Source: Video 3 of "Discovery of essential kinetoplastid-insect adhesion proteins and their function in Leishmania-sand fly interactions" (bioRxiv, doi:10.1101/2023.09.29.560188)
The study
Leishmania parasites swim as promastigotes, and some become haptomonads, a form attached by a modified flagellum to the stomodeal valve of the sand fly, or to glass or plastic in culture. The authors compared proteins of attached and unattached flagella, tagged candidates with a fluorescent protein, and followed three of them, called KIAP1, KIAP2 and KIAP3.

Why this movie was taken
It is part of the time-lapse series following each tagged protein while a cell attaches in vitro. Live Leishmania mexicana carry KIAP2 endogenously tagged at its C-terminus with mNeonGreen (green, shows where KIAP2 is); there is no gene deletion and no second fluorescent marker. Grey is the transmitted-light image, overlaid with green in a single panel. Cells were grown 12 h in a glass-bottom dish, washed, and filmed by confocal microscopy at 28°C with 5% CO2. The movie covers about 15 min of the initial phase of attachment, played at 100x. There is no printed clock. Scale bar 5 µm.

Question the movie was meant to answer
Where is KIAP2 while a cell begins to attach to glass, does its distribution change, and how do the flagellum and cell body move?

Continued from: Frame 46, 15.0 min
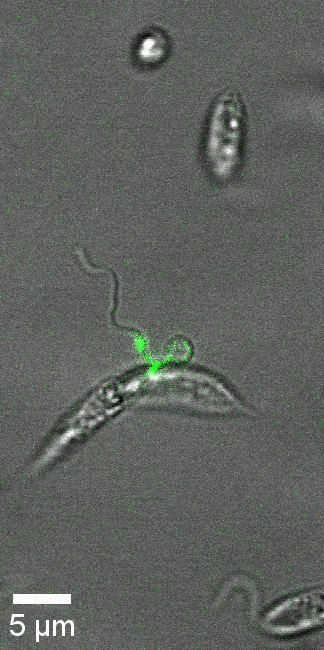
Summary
The *Leishmania* flagellum is turning from a motor into a tether. From about 1.0 min the parasite holds one place on the glass near its flagellar tip, and that place stays fixed within about 0.5 µm to the end while the body sweeps around it. KIAP2 is detectable there as a faint focus by about 2.7 min and builds up gradually, roughly tenfold by 15.0 min. Meanwhile the flagellum slides outward through the contact: its free end grows from under 1 µm at 2.0 min to about 4.6 at 6.7, 9 at 9.7 and 11 at 12.7 min, then stops, as the stretch behind the anchor falls from about 22 to 11–12 µm. The near-constant total of 20–23 µm argues for slippage over shortening. From 9.7 min the anchored-side bends stop changing shape, and by 11.7 min one has closed into a persistent loop about 2 µm across. By 15.0 min the anterior body lies only 2–2.5 µm from the anchor. A fixed point, a sliding attachment region and a flagellar loop match the stage of stable early adhesion described in other cells, which is still reversible (PMC10195081). Flagellar shortening and a broad plaque come later and were not seen. Swimming neighbours came and went without attaching stably.

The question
The movie largely answers it for one cell. KIAP2 is weak along the distal flagellum at first, gathers at the contact from about 2.7 min, and keeps increasing there. It also forms a pool at the flagellar exit. By 9.3–10.3 min it runs continuously between exit and anchor but is almost absent beyond, and the anchor patch is broader by 13–15 min. The flagellum pivots, slips and folds while the body draws near, so the KIAP2-bearing stretch between the two accumulations becomes shorter. Uncertainty remains because only one cell is followed, focus varies and bright regions saturate. Localisation alone cannot show that KIAP2 is needed for attachment or pulls the cell.

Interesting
1. KIAP2 stops sharply at the anchor (9.3–15.0 min), and the retained signal behind it strengthens as that stretch shortens. The contact might trap KIAP2 or block its passage to the tip. I am confident of the pattern, not the mechanism. FRAP on either side, with a freely diffusing flagellar membrane marker, could separate trapping from a general barrier.

2. From 9.7 min KIAP2 lies 0.1–0.2 µm to the inside of flagellar bends, in both directions of curvature, and inside the loop, having followed the flagellum's line before 8.3 min. In mature haptomonads KIAP2 belongs to a filament network linking plaque to anterior cell tip (PMC13416946), so an early strand separate from the axoneme, perhaps under tension, could buckle the flagellum and draw the body in. The displacement is clear here; tension is a guess. Laser cutting of the strand, or super-resolution imaging with an axoneme marker, would test it.

3. The flagellum slides through a fixed contact and then folds, so the adhesion can move along the flagellar membrane before any disassembly. I am fairly confident of the slippage, because free-end length rises steadily while the tip stays in focus. In the companion movie of KIAP1 and KIAP3 another attaching cell also forms a loop, which ends up beyond the contact with the body against it. Bleached marks on a labelled axoneme, and paralysed mutants, could test whether beating drives it.

